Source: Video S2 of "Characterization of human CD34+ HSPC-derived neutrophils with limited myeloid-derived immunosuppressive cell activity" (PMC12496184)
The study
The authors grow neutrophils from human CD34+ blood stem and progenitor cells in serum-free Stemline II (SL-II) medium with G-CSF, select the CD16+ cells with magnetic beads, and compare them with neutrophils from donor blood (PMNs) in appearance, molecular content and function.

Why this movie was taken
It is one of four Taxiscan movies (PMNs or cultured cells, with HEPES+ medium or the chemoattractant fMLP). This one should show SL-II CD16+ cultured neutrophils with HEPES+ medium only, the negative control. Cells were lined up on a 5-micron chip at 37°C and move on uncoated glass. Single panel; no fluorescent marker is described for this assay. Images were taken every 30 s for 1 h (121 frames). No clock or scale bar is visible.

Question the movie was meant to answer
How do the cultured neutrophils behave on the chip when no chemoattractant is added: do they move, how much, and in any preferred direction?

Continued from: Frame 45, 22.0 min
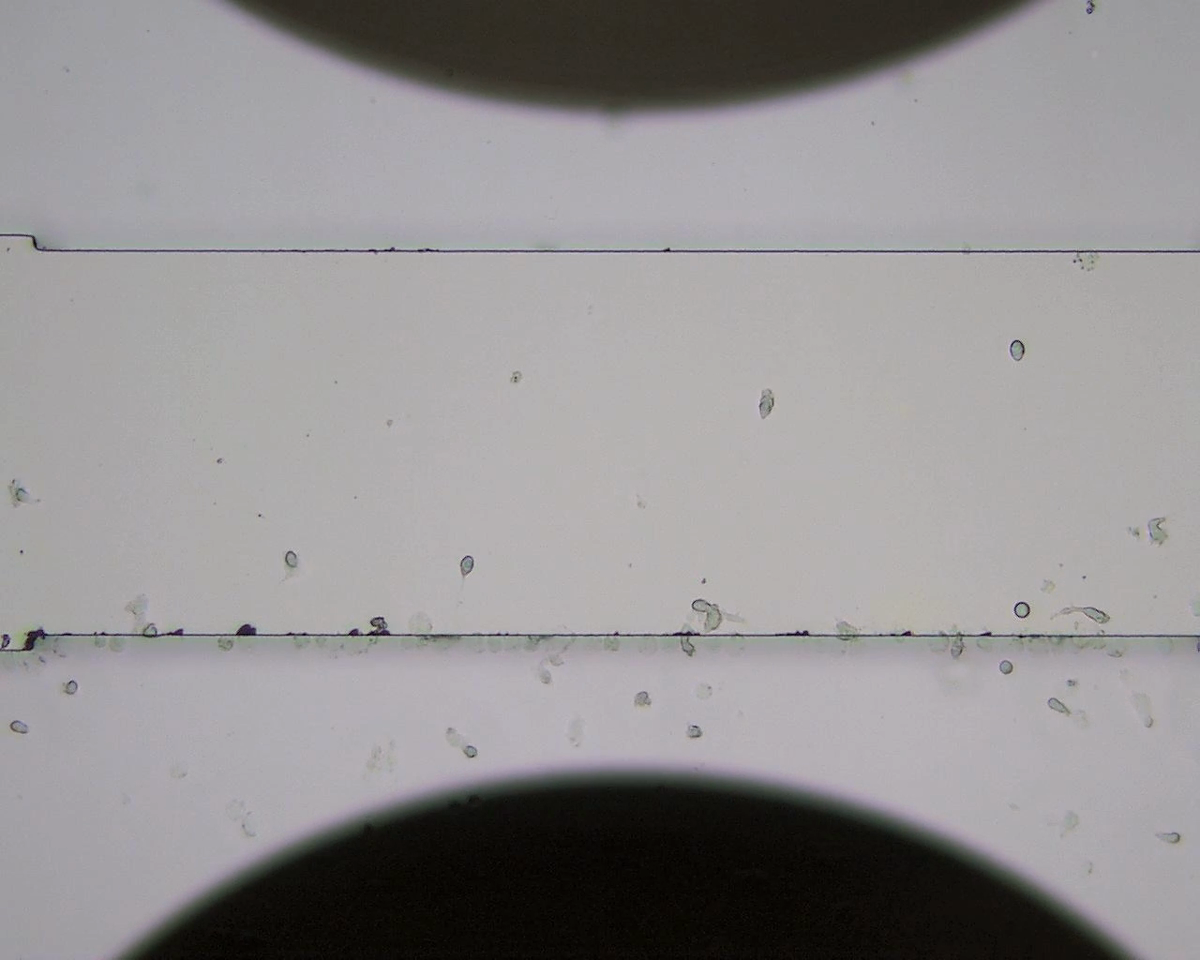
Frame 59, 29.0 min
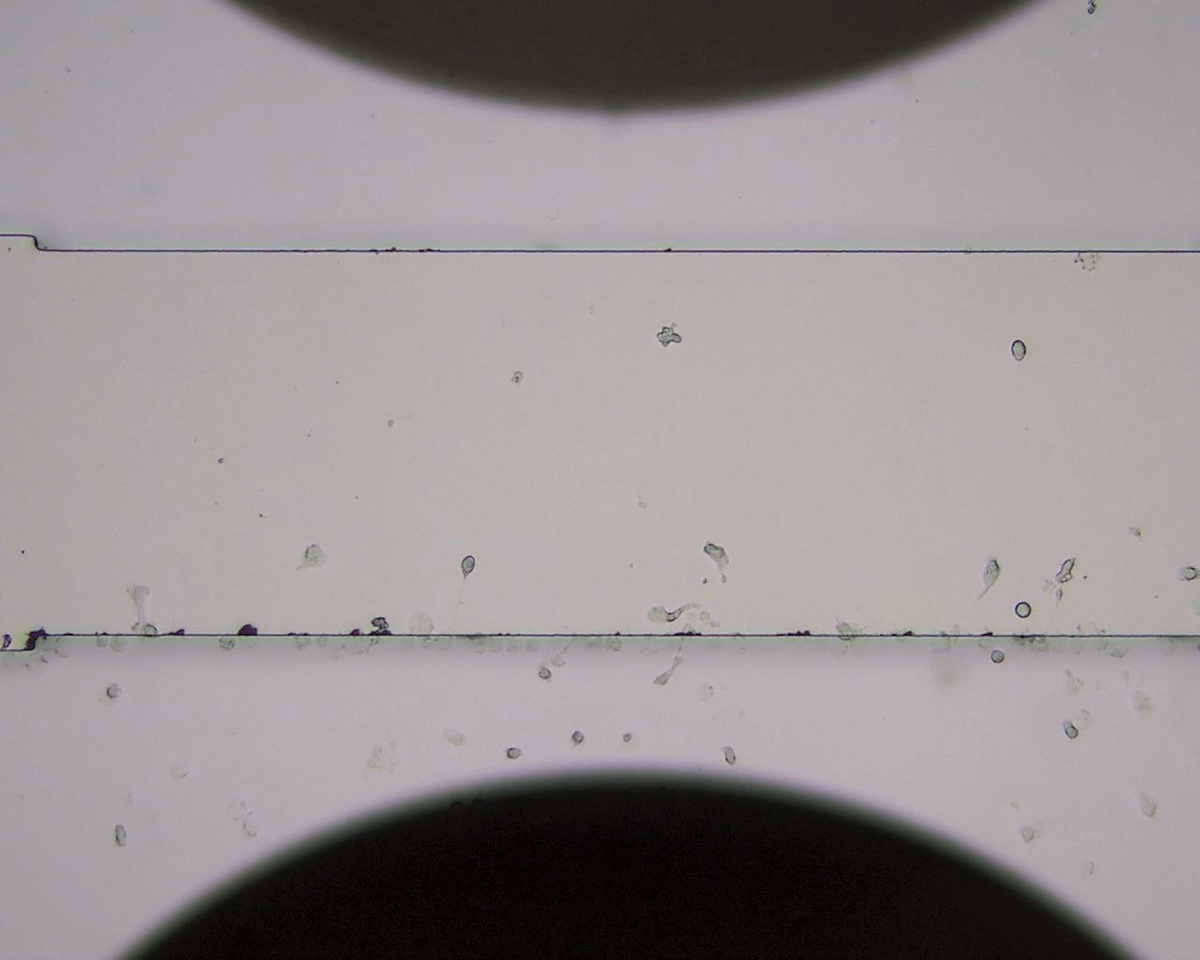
The cells' fronts prove short-lived, so runs end in turns. The farthest-advanced crawler moves forward for about a minute, then swings mostly parallel to the edge for about five cell diameters. It stalls by 28–29 min as a multi-lobed body, perhaps because protrusions compete for actin assembly. Turning away from its forward path argues against a strong attractant pulling it across. The first crawler, which had been running parallel to the edge, slips out at the side of the field by 24.5 min.

Nearer the edge, three cells advance a few diameters with trailing tails. One newly enters at about 23 min. The recent entrant leaves its neighbour after contact, while the neighbour stretches along the edge. The third, beside the stationary round cell, drops its sideways heading and runs forward between about 24.5 and 26.5 min. Its tail draws out long behind it and then begins to shorten, as expected if a stuck rear is at last giving way. These forward runs alone might suggest a weak bias, but another terrace cell drops back almost to the edge, and one at the edge crawls away into the loading compartment, tail behind it.

A teardrop-shaped terrace cell keeps its tail yet stays put: polarised shape without travel.

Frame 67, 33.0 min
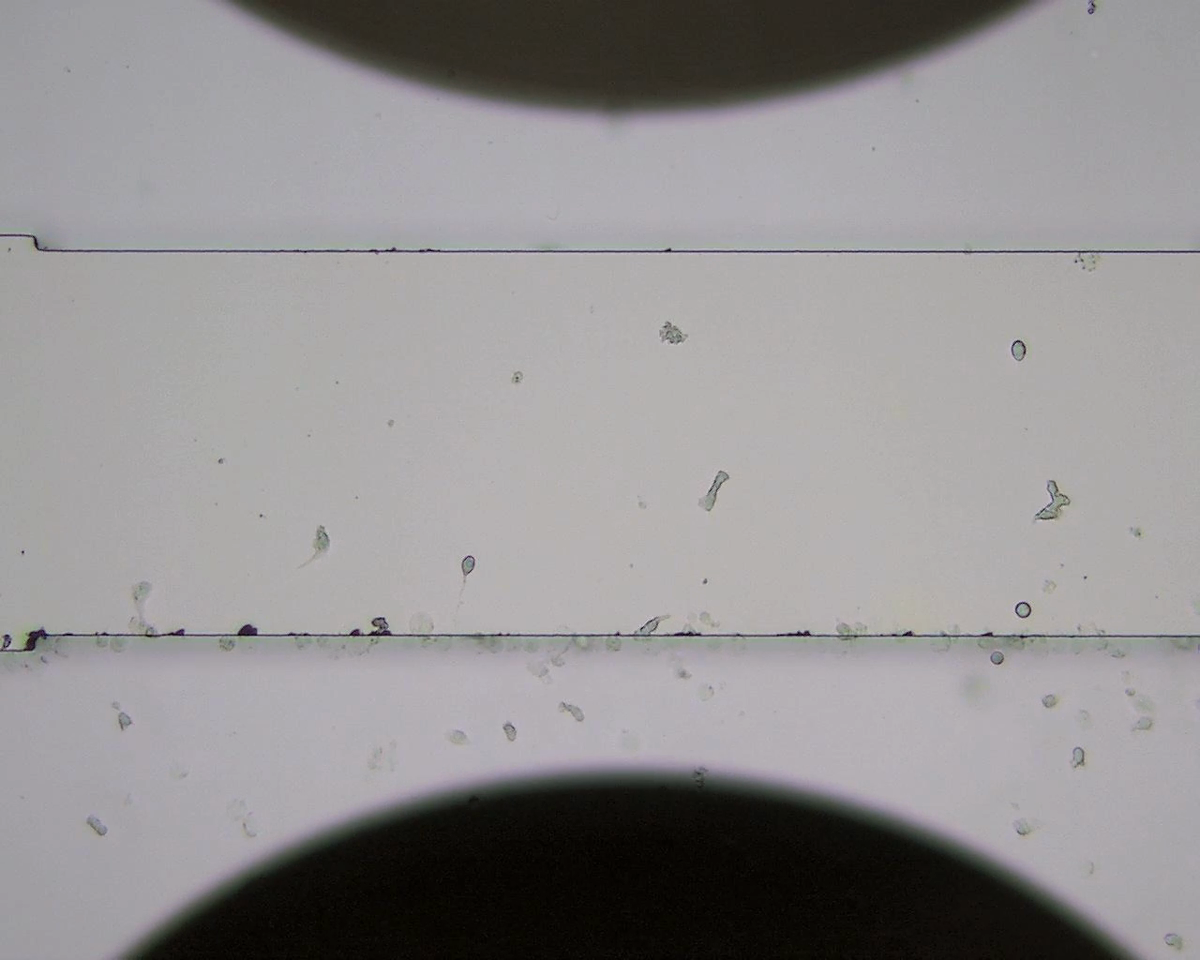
The cells still crawl in bouts, and freeing the rear starts one of them. The crawler beside the stationary round cell draws in its bead-tipped tail by about 30.5 min and at once moves about four cell diameters into the terrace. It runs beside another cell by 31.5 min and touches it by 32.5 min, forming one branched outline at 33 min. Neutrophils can attract one another with secreted LTB4 (PMC7372224), but a chance encounter would explain this single meeting.

Another terrace cell advances a similar distance. It draws out a long tail by 30.5 min, which shortens by 32.5 min, probably as rear adhesions release and myosin II pulls the body in. Its front bends first one way, then the other, so it steers while moving.

The farthest crawler has stopped. Small round lobes now bud all around its outline and change from minute to minute, which looks more like membrane blebbing than a few fronts competing. Damage or contractile stress could cause it; the images cannot say. Nearer the loading edge, the recent entrant's former neighbour swings its front across the boundary into the loading compartment and is still straddling it at 33 min. The tailed teardrop cell still stays put.

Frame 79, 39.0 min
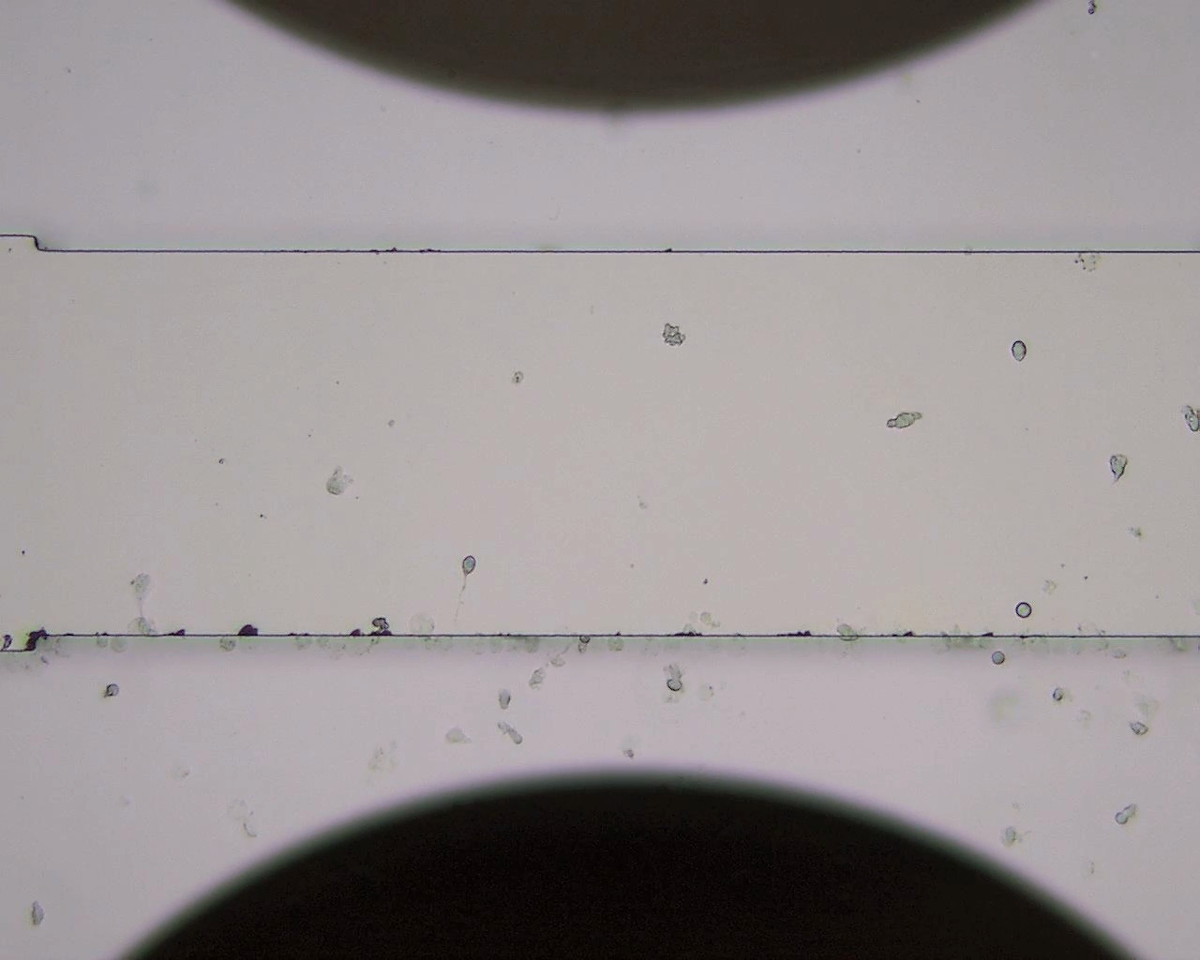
The cells still choose and hold axes without a shared guide, and one leaves the terrace altogether. The former neighbour near the loading edge draws its body through the boundary by 34.5 min, trails a tail, and meets another cell behind the edge by 38.5 min. A full return is hard to reconcile with a strong forward cue.

Contact does not bind cells together either. The touching pair creeps sideways as one outline until about 35 min, then separates by 36 min. One partner continues to the side of the field, while the other compacts, nearly stalls, then edges forward. This makes a chance encounter more likely than strong mutual attraction.

The crawler midway along the terrace shows the best persistence. Its front hooks sideways by 34 min and the body follows for about eleven cell diameters, mostly parallel to the edge, at a fairly even pace near two diameters per minute. Probably one Rac-actin front stayed dominant while myosin II kept retracting the rear. A third terrace cell loses its tail, rounds, then spreads again, advancing about three diameters.

The farthest crawler keeps budding small lobes in place. Behind the edge some cells move away from the terrace while others approach.

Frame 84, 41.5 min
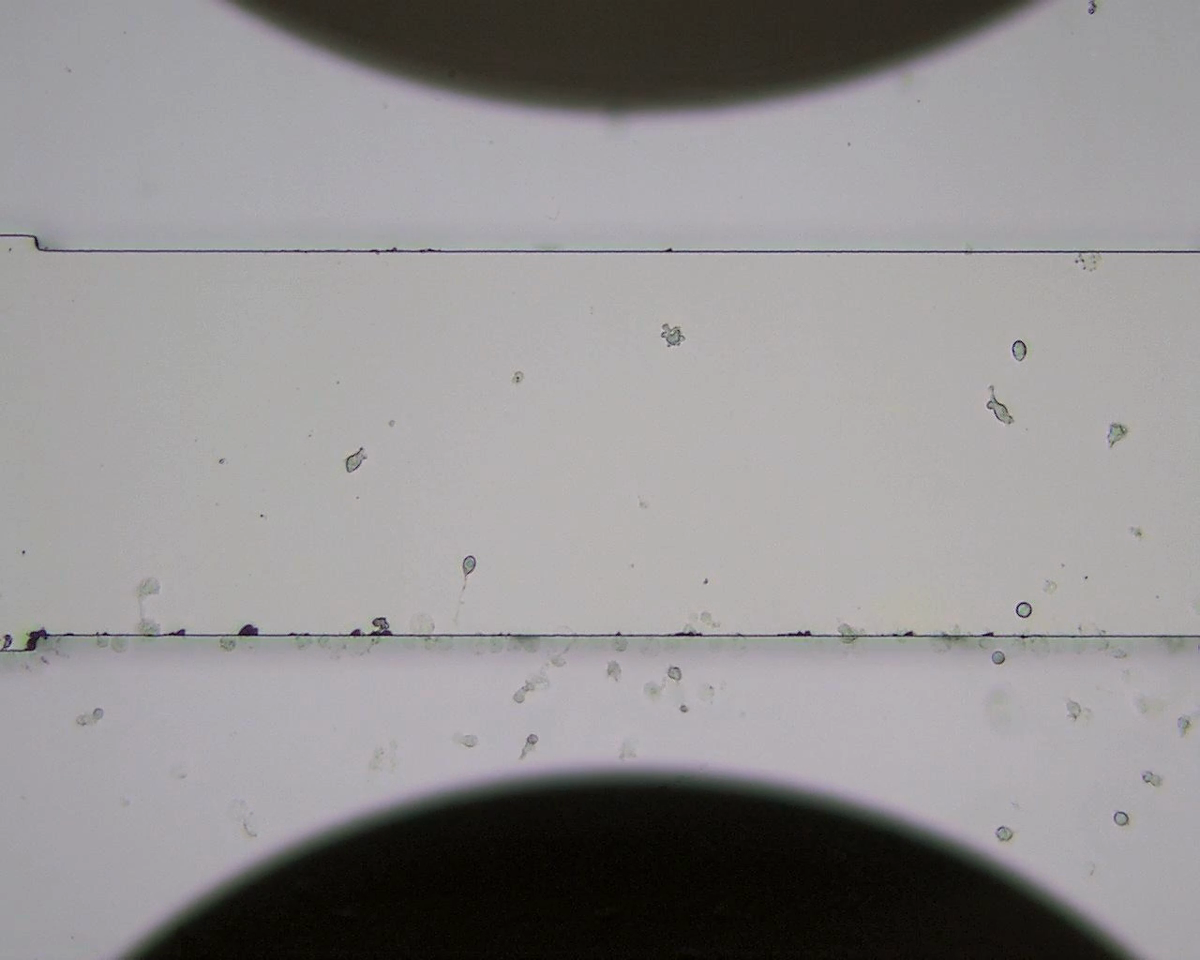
The cells keep separating persistence from direction, and the best crawler now appears to lose its axis. This cell, the one running parallel to the edge, covers another five or so diameters at a fairly even pace, with a ruffled front and a small rear knob. By 41 min its front tilts toward the far compartment. Thirty seconds later a thin process still points that way, while the broader body lies toward the loading edge. Probably the Rac-actin front split and the two branches are competing; one frame cannot show which will win.

One former contact partner leaves the field at the side. The other elongates and gains about two diameters toward the far compartment, then broadens and bends, its tail behind it. The third terrace cell turns from pale to refractile and swings its axis more than once for little gain. The farthest crawler sprouts lobes in place.

Behind the edge, several cells move away from the terrace, and no clear new entry occurs, so a shared forward cue remains unsupported.

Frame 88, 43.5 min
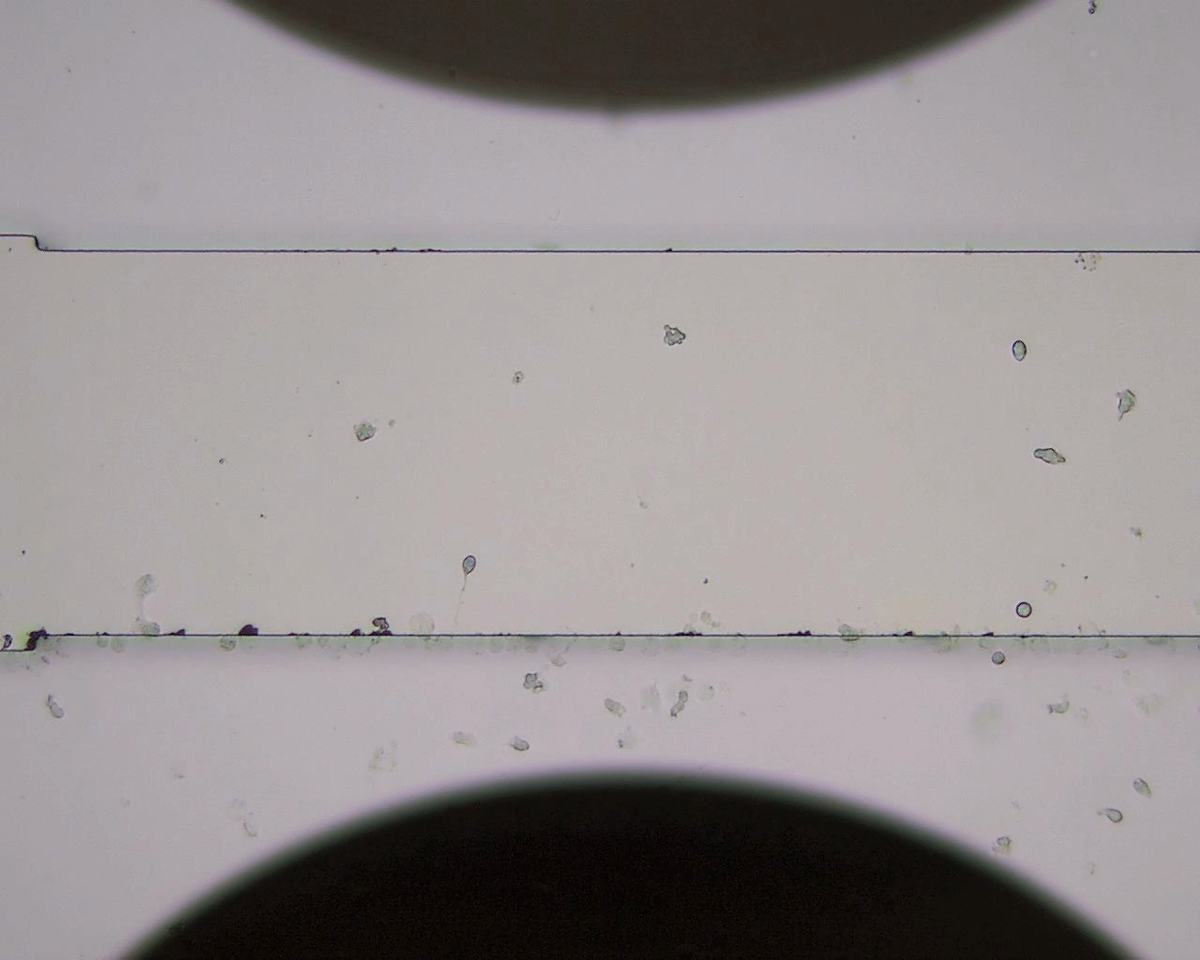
The best crawler's competing fronts resolve in favour of the branch facing the loading edge. By 42 min its thin process toward the far compartment has been pulled in. The body then retreats diagonally, toward the edge and sideways, about four cell diameters in 2 min. It compacts and pushes out a side lobe at 43 min, then stretches along the edge by 43.5 min. Probably Rac-actin assembly collapsed in the losing branch while myosin II retracted it. Backing off after pointing forward is hard to reconcile with a strong attractant.

Meanwhile the remaining former contact partner, tail trailing, and the third terrace cell, now pale and broad, each gain about two diameters toward the far compartment. Two forward runs against one retreat still leave only a weak bias possible. The farthest crawler draws in some lobes without travelling.

Behind the edge, a pale cell rounds up and respreads within 2 min, while a round neighbour becomes a teardrop almost in place, so resting cells can polarise too. Other cells there move sideways or away from the terrace.

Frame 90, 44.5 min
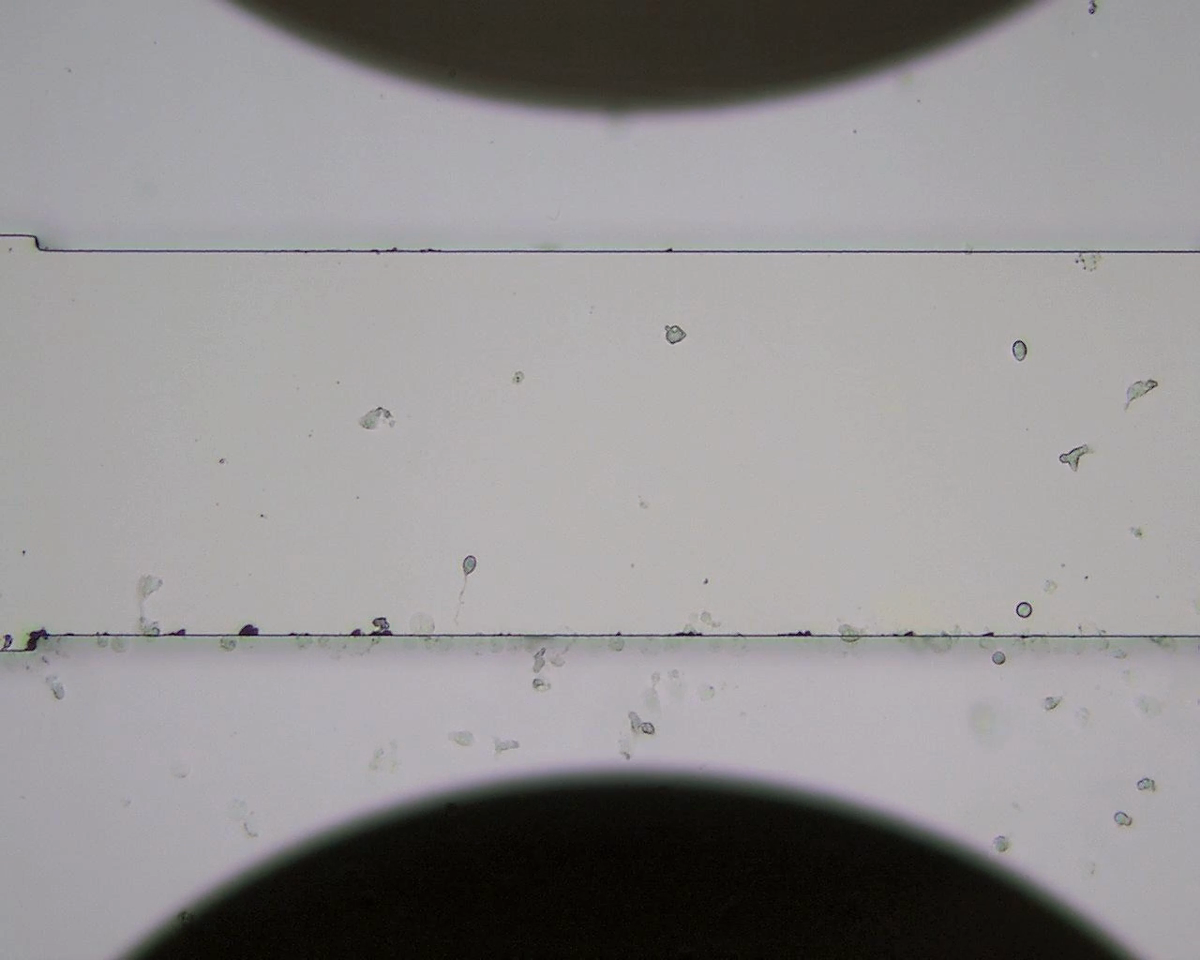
The best crawler splits its front again, just after settling on an axis along the edge. It swings its leading end toward the far compartment by 44 min, then forms a Y with two arms and a small refractile knob behind, gaining little more than one cell diameter, mostly sideways. Two Rac-actin fronts are probably competing again, so its latest retreat was not a lasting commitment to a direction.

The former contact partner shows the alternative: its front bends sideways, then its body stretches into one diagonal axis with a thin tail still behind. The third terrace cell compacts, then spreads asymmetrically up to a small particle beside it; contact is likely, but uptake is not shown. The farthest crawler draws in most lobes and stays put.

Behind the edge, one cell moves away from the terrace and sideways until it abuts a neighbour, while another cell advances about one diameter toward the terrace. A shared heading is still lacking.

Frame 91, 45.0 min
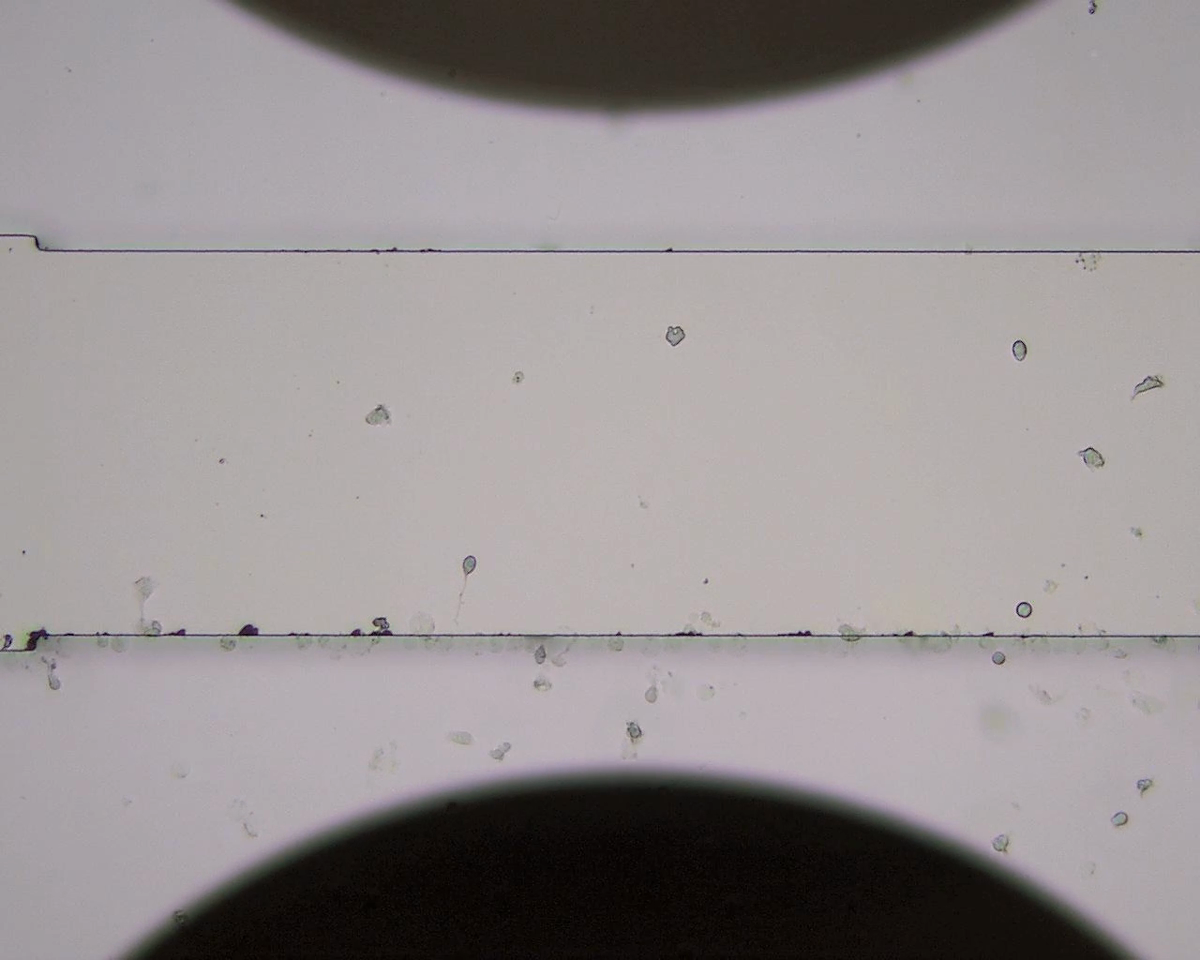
The best crawler ends its split without turning back: within 30 s the Y-shaped cell gathers both arms into one broad body. It shifts about one cell diameter parallel to the loading edge, leaving its small knob behind. The two Rac-actin fronts probably merged, or one took over while myosin II pulled in the other; the frames cannot separate these. Either way, the competition slows the cell only briefly and does not orient it toward the far compartment.

The former contact partner slides less than one diameter, sideways and slightly forward, and its tail shortens, consistent with a sticky rear being drawn in. The third terrace cell compacts again almost in place; the particle beside it is no longer distinct, but it may simply be covered rather than engulfed. The farthest crawler still changes lobes without travelling.

Behind the edge, one refractile cell turns pale and elongated with little displacement, probably by flattening, while its neighbours keep their contrast. The round terrace cells remain fixed.

